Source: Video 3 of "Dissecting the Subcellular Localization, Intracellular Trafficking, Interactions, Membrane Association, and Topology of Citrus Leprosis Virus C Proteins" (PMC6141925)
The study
The authors express individual proteins of citrus leprosis virus C, fused to fluorescent tags, in Nicotiana benthamiana leaves infiltrated with Agrobacterium. They ask where each protein sits in the cell and how it relates to the cell's own structures. No virus infection is present here.

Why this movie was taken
It looks over time at p29, the putative coat protein, together with the endoplasmic reticulum (ER). Leaf epidermal cells co-express p29 fused at its C-terminus to eGFP (green) and the ER marker mCherry-HDEL (red); the two channels are merged in a single panel. Confocal microscopy (Leica SP8); fluorescence was generally monitored about 72 h after infiltration. The methods give one frame every 10 s, played at 8 frames per second; no clock is printed. Scale bar 7.5 µm. Coloured arrows were added by the authors to mark p29 structures; the caption does not explain the white arrowheads in the first frame. The last frame has a black strip at the bottom with no image.

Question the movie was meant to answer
How do the p29:eGFP structures behave over time, and how does this relate to the ER?

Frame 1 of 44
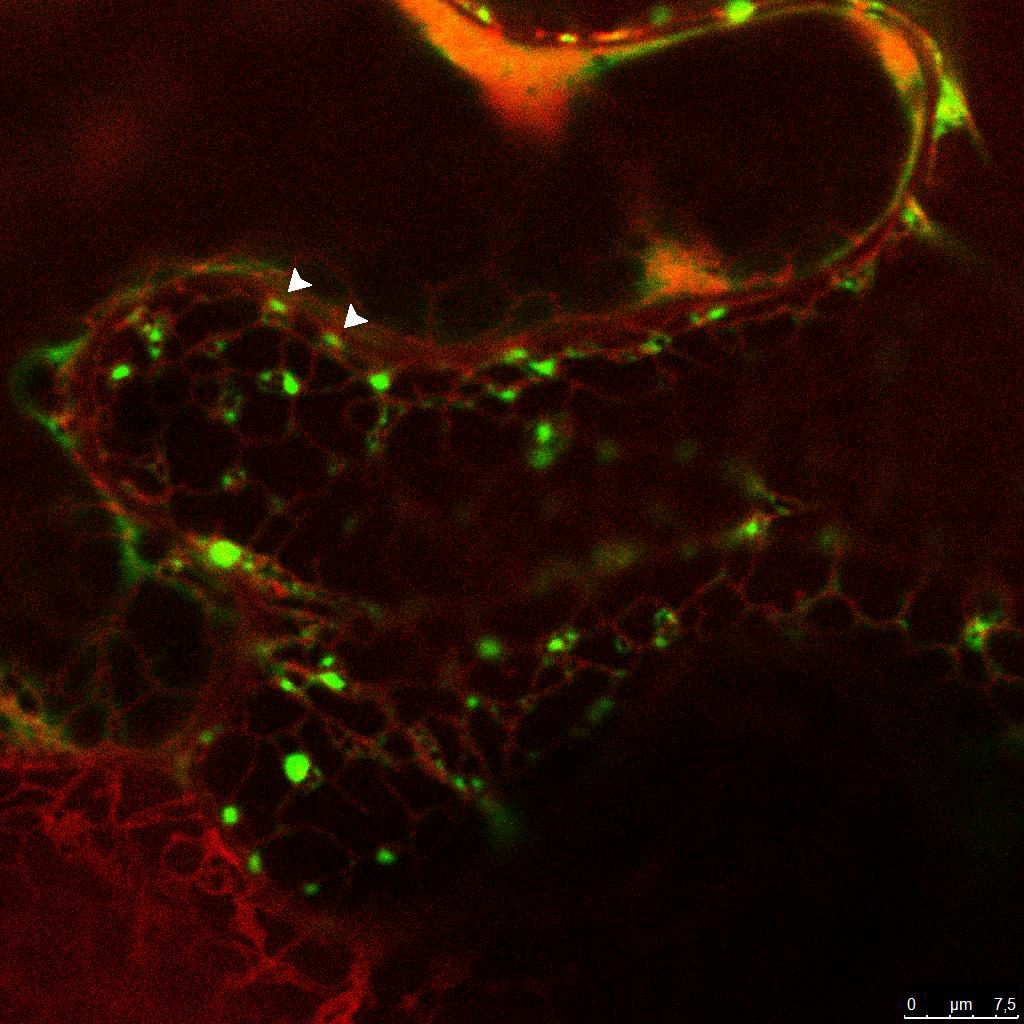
These are leaf epidermal cells, where a large vacuole presses the cytoplasm into a thin layer beneath the lobed wall. The ER runs through that layer as tubules joined at three-way junctions. The HDEL signal keeps mCherry in the ER lumen, so the marker traces the polygonal meshes here. In plant cells generally, myosins moving along actin drive streaming and remodel this network, carrying other bodies too. The experiment asks whether structures made by p29, with no virus or other viral protein present, stay put, travel or merge, and whether the ER guides them.

At the start, p29:eGFP has already gathered in one cell into many discrete bodies, from submicron spots to some about 2 µm across, plus clusters and small ring-like groups. Many sit on or beside ER tubules and junctions. The mCherry signal inside them is about as strong as on the tubules and rises with p29 brightness, so it could be spillover from eGFP or real ER content; this merge cannot say whether the lumen is excluded. A neighbouring cell interlocks with the first across a wall, seen as a dark gap between two cortical layers. It has ER-rich cytoplasm around its vacuole and mostly diffuse p29. Another adjoining region has bright ER but almost no p29, so the ER marker does not itself produce the bodies. The size range could reflect self-assembly or fusion, but one frame cannot show either, and closeness to the ER is partly expected in so thin a cytoplasm.

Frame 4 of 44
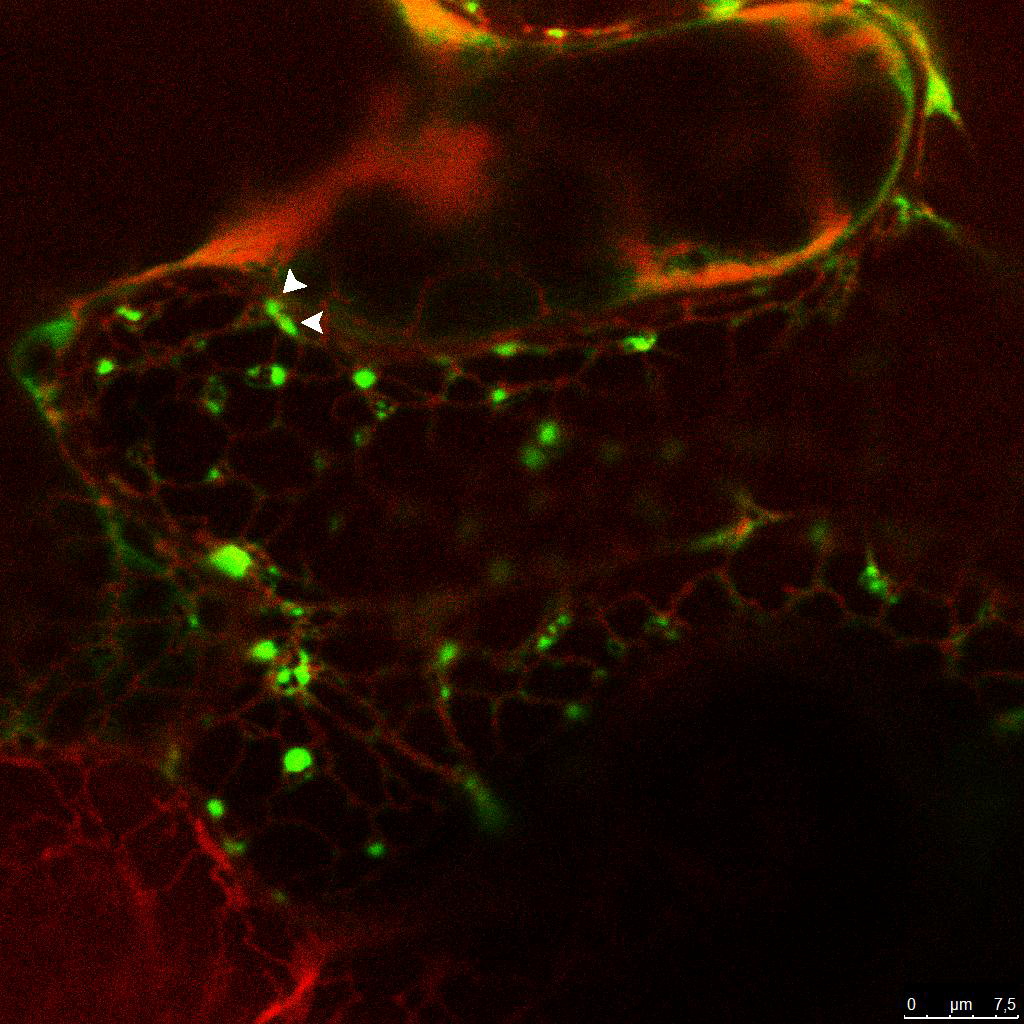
Two p29 bodies are approaching each other within the thin layer of cytoplasm. The pair marked by the arrowheads starts about 4 µm apart, closes the gap fairly steadily over 30 s, and now touches end to end. Both also shift relative to neighbouring bodies, so drift of the leaf cannot explain the encounter. Their closing speed, about 0.1 µm/s, is far below the mean 0.6–1.5 µm/s of organelles and inert bodies in N. benthamiana epidermis (PMC4591342), so they may be tethered, perhaps carried by slowly remodelling ER or actin. Two lobes remain distinct, so this is contact and not yet fusion.

Motion differs from body to body. Several large ones keep their places beside the same ER meshes, while smaller ones regroup into a tight ring-like cluster in the lower lobe. On the far side of the same cell, a p29 cluster runs about 8 µm along the ER in 30 s (roughly 0.3 µm/s). Across the wall, the neighbouring cell shifts masses of ER-rich cytoplasm within tens of seconds, consistent with active streaming there. The polygonal ER largely persists, and bodies stay beside tubules as they move, which fits ER-linked movement but does not prove attachment.

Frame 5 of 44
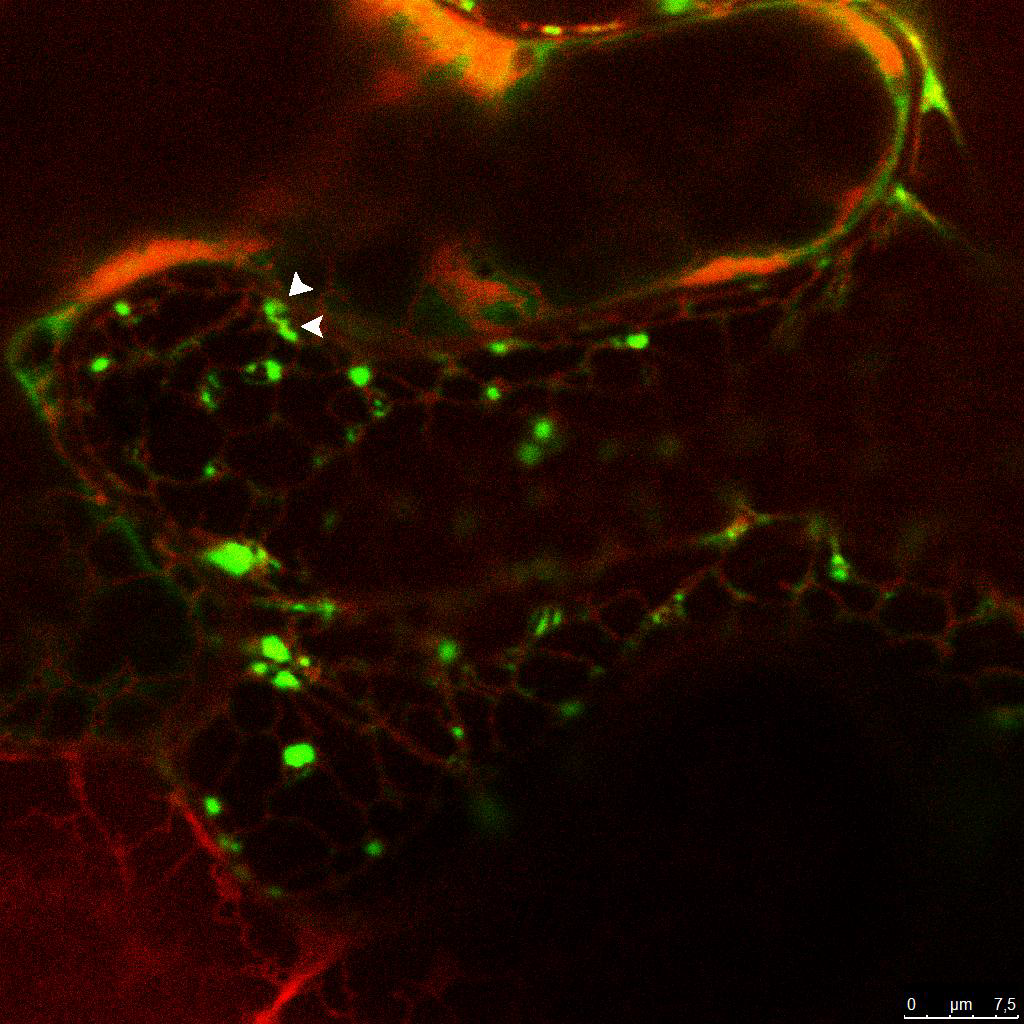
The two arrowhead-marked p29 bodies stay in contact but have not merged. After another 10 s the upper one is broader and the pair is kinked, with no rounding into a single mass. Liquid-like droplets would be expected to relax toward a sphere, so slow coalescence, stiff contents or simple adhesion all remain possible.

The tight ring in the lower lobe has already opened into two larger bodies flanked by smaller ones, so that grouping was loose and short-lived. Some could have joined, but 10 s sampling cannot track each one.

Along the ER at the far side of the cell, the travelling p29 cluster has shifted another 2 µm and become more compact, still beside the tubules, at roughly 0.2 µm/s. Another p29 signal is drawn out along a cytoplasmic strand, probably through transport, though motion during scanning could stretch it. Some ER polygons reshape while several large bodies hold position, so transport acts unevenly within this cell and some bodies are probably tethered. The ER-rich cytoplasm redistributed along the wall belongs to the neighbouring cell, so it is not what these bodies are resisting.

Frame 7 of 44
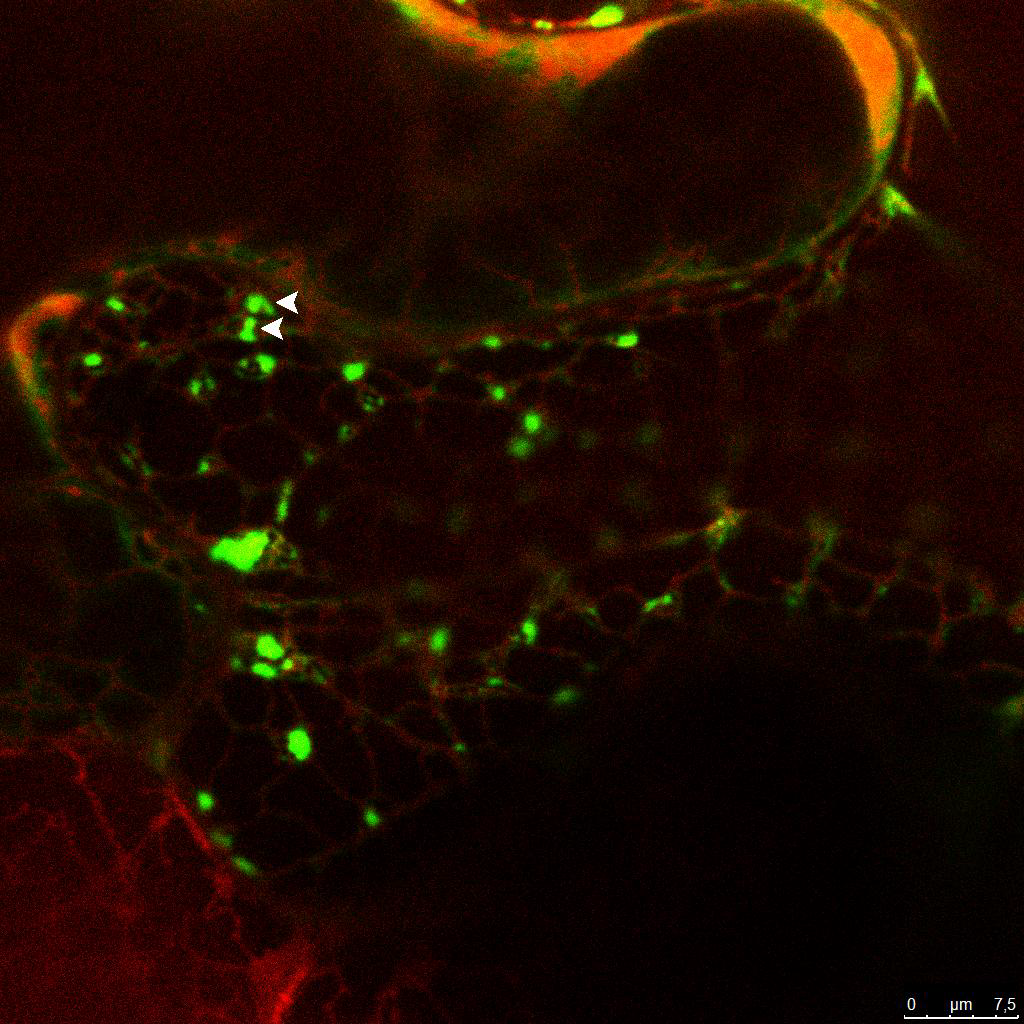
The two arrowhead-marked p29 bodies stay paired but pivot around each other instead of fusing. After allowing for a small shared drift, the lower one swings about 2 µm beneath its partner, mostly in the last 10 s, and a narrow waist or gap now separates them. That favours adhesion or a shared tether over rapid liquid-like coalescence. The two largest bodies of the lower cluster also draw closer yet stay distinct.

The neighbouring cell, which wraps around the outside of this lobe, moves an ER-rich mass of cytoplasm past the lobe's tip, covering roughly 10 µm in 20 s (about 0.5 µm/s). The p29 bodies just across the wall barely move, as expected if each cell streams on its own; their stillness therefore says little about how firmly they are anchored.

The large angular p29 mass becomes broader and more irregular beside finer p29 and ER structures. A rod-like p29 signal about 3 µm long newly appears near it, perhaps a body in transit smeared during scanning. The compact far-side cluster has faded, having dispersed, moved or left focus.

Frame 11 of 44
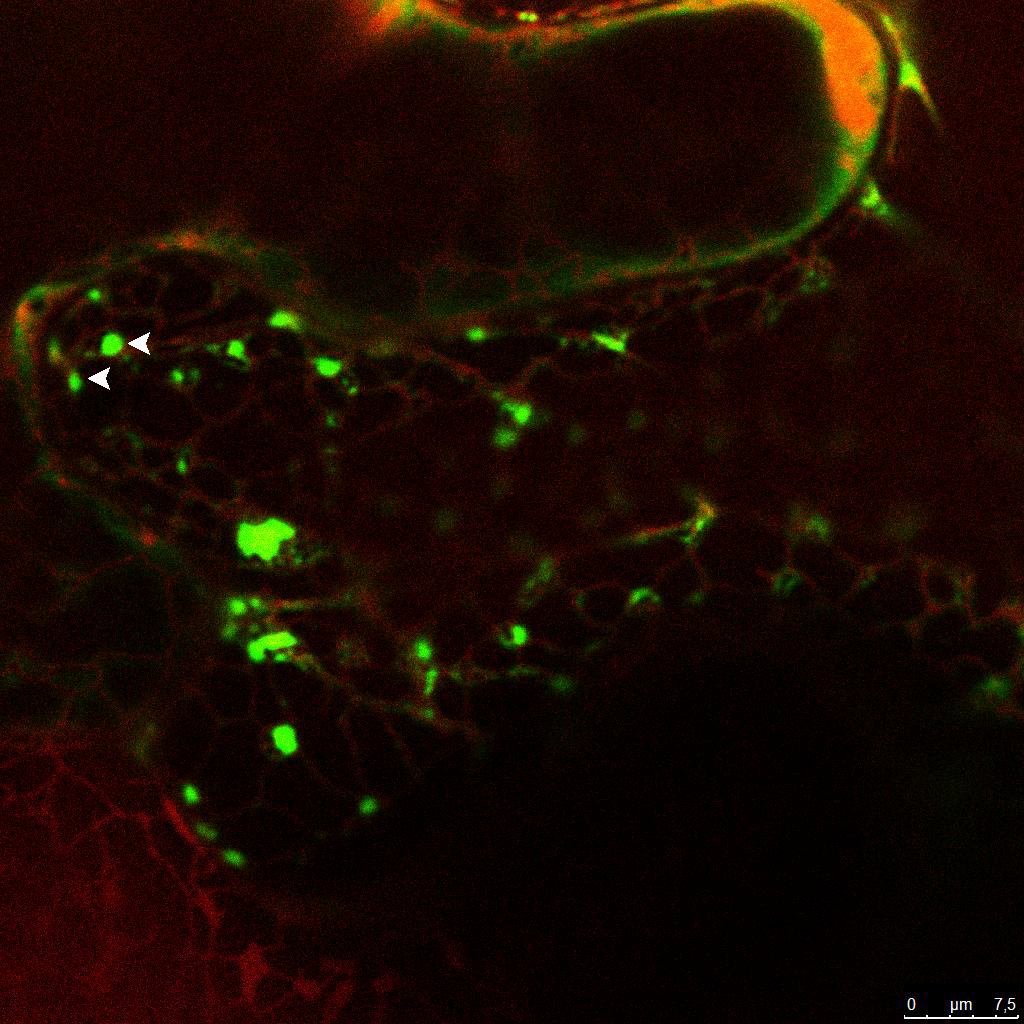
The cell now carries the two arrowhead-marked p29 bodies apart along an ER-lined strand, so their contact was reversible. The lower one leaves first, at about 0.8 µm/s, and the upper follows about 10 s later. Both then slow toward the lobe's end, leaving a gap of about 3.5 µm. Their staggered runs on one route suggest intermittent actin-myosin transport, with the ER as a companion or carrier; actin is unlabelled.

Elsewhere p29 bodies appear to coalesce. The rod-like signal reaches the large mass as a rounded body, touches it, then becomes a shoulder that is no longer distinct, which supports the earlier reading of a body in transit. The two large bodies of the lower cluster also become one elongated, irregular mass. Neither product rounds up, so stiff or viscous contents, or tight packing below resolution, remain possible.

Across the wall, the neighbouring cell briefly bridges its vacuole with ER-rich cytoplasm, which withdraws within about 20 s. In the p29-rich cell, many ER meshes and their bodies stay put.

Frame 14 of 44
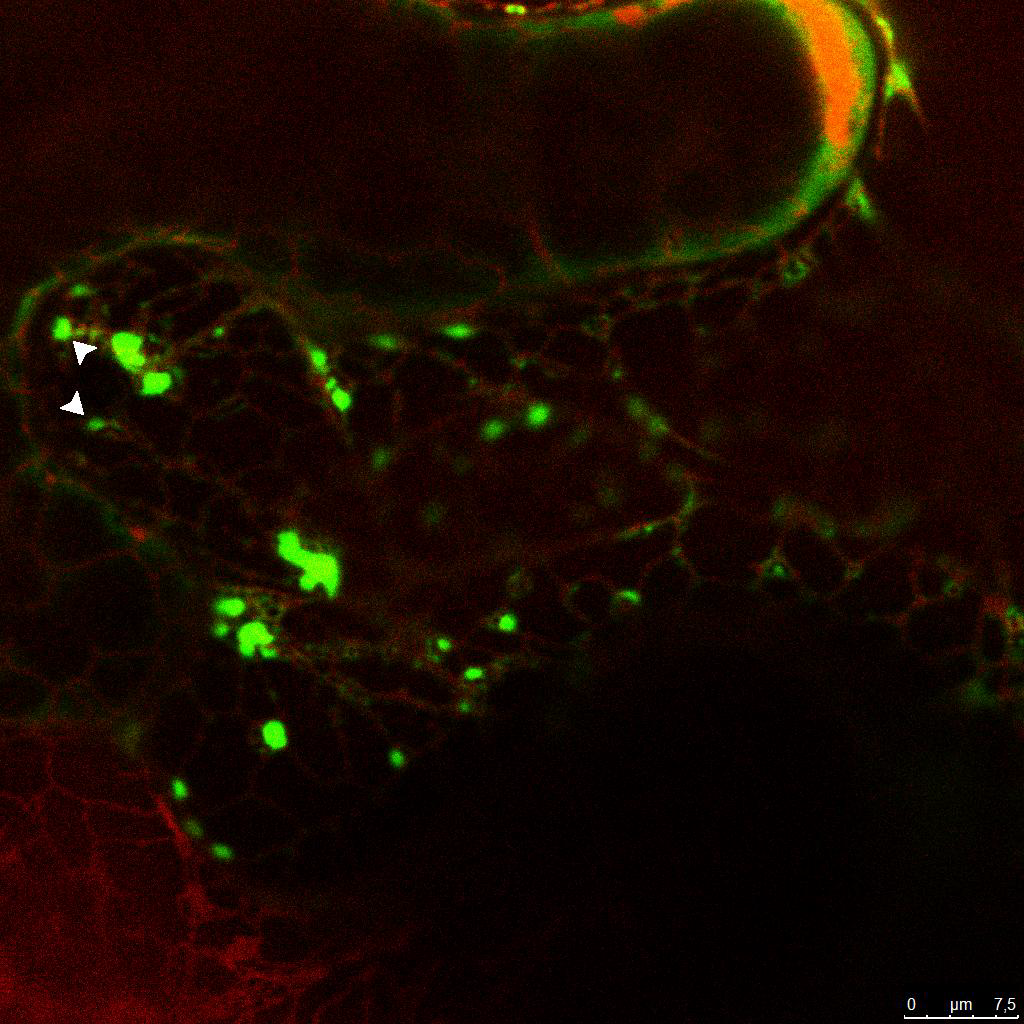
The cell now sends the two arrowhead-marked p29 bodies on separate ways, so they no longer share a route. After allowing for drift, the upper moves about 3 µm toward the lobe's tip while the lower, dimmer one turns back beside ER tubules, nearly doubling their separation to about 6.5 µm. Opposite directions argue against bulk flow of the whole layer and favour local tracks, probably actin.

The largest p29 mass keeps its place for 20 s, then shifts about 2.5 µm in 10 s and stretches into a lobed, elongated shape. Local pulling or shear could deform it, and this weakens any idea of a droplet rounding up. Its earlier merger may have been only close packing.

Along an ER-lined strand in the upper lobe, two bodies already present at the start of this interval travel toward the tip. The larger lengthens to nearly 5 µm as it moves about 4 µm in 10 s, then another 5 µm, and the two end up side by side as large bodies. Since both were seen apart beforehand, this is transport bringing them together, although smaller bodies, including a ring-like one that disappears from its place, may have been gathered on the way. The isolated large body in the lower lobe stays put, so transport remains local.

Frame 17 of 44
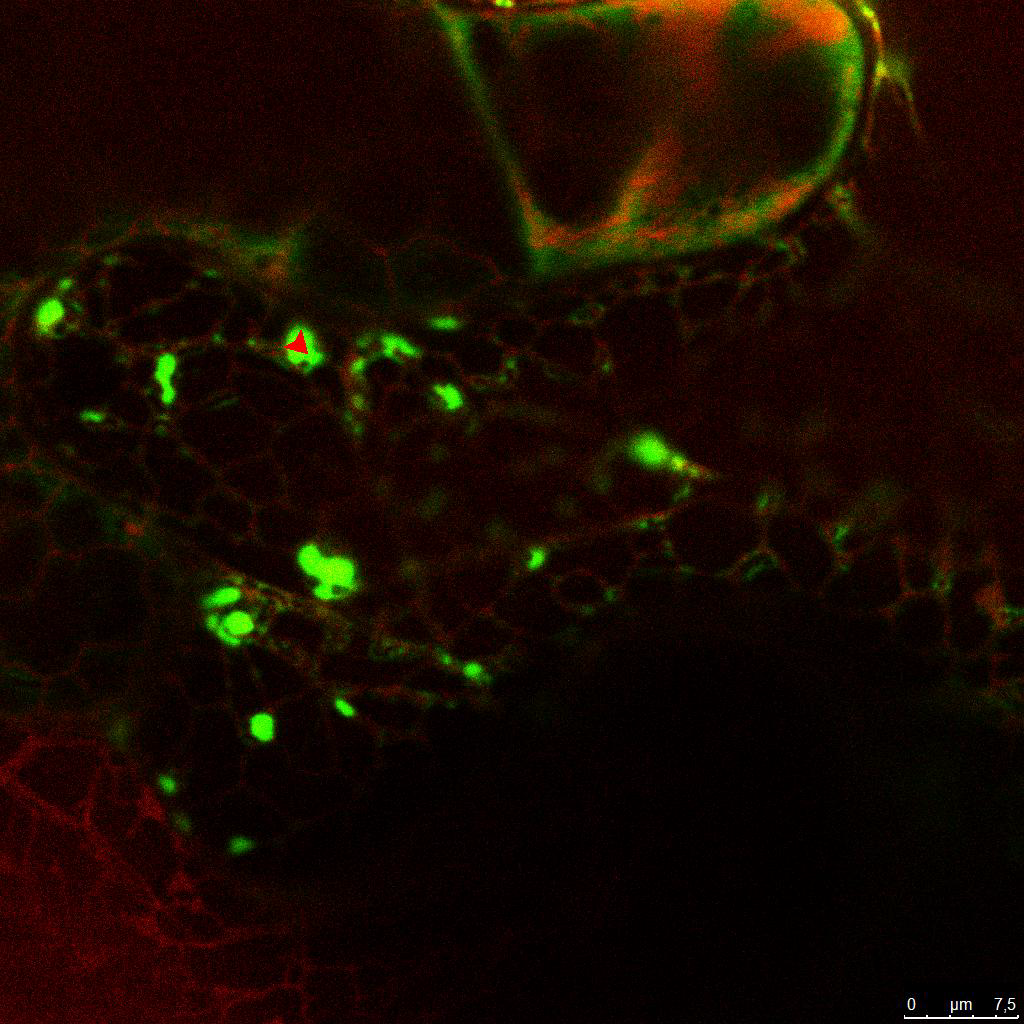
The cell is redistributing p29 bodies along ER-lined strands, separating some and bringing others together. The two large upper-lobe bodies part: one travels about 5 µm to the lobe's tip and meets the smaller body last marked by the upper arrowhead. Within 10 s they look like one compact body, better evidence for coalescence than earlier contacts, though overlap remains possible. Its former neighbour stays and elongates.

At the new arrow, only faint p29 signal lies at an ER junction, yet a bright body about 2.5 µm across is there 20 s later. Delivery from another depth is more likely than such rapid assembly. Farther along, bodies stream out in a row, and a large body now sits at an ER-marked strand, probably by accumulation.

The largest p29 mass stays nearly still and lobed, consistent with local anchoring and stiff or clustered contents. The neighbouring cell has again thrown strands across its vacuole, but that streaming lies beyond the wall and does not act on this mass.

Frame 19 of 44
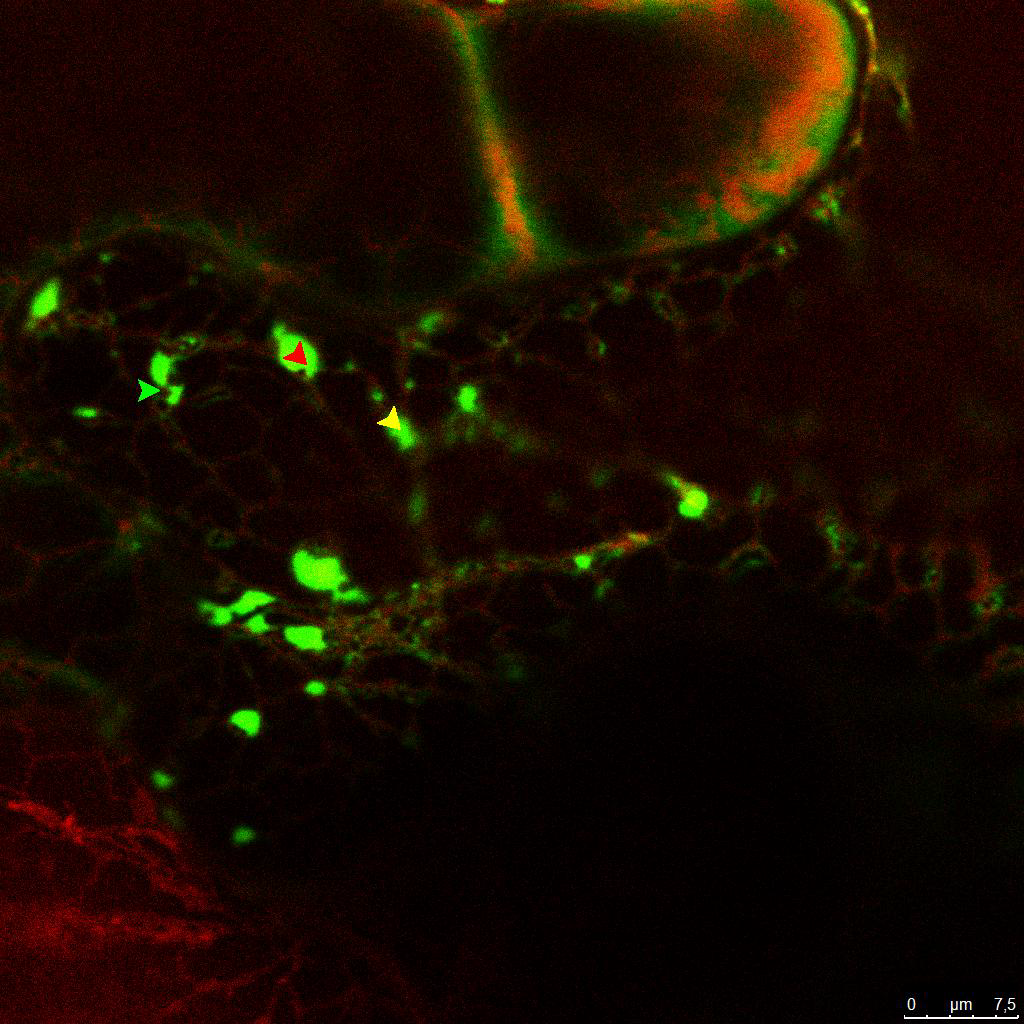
The cell is now breaking p29 groups apart while carrying individual bodies along ER-lined strands. The elongated body left behind in the upper lobe (green arrow) narrows into two unequal lobes, within the last 10 s. This could be fission under local pulling, or two packed bodies starting to separate, so earlier apparent mergers may also be reversible.

At the yellow arrow, a loose cluster gives way in 10 s to one elongated body about 5 µm along a strand, with small spots behind it. One member may have been carried off, or several may have compacted in transit. Farther along, a large body travels steadily at about 0.2 µm/s, its tail first ahead and then behind, as expected if it follows a strand.

In the lower cluster, the round body leaves its ring of companions, which spread into an irregular chain. The largest mass stays put but becomes more compact, so its contents are not wholly rigid.

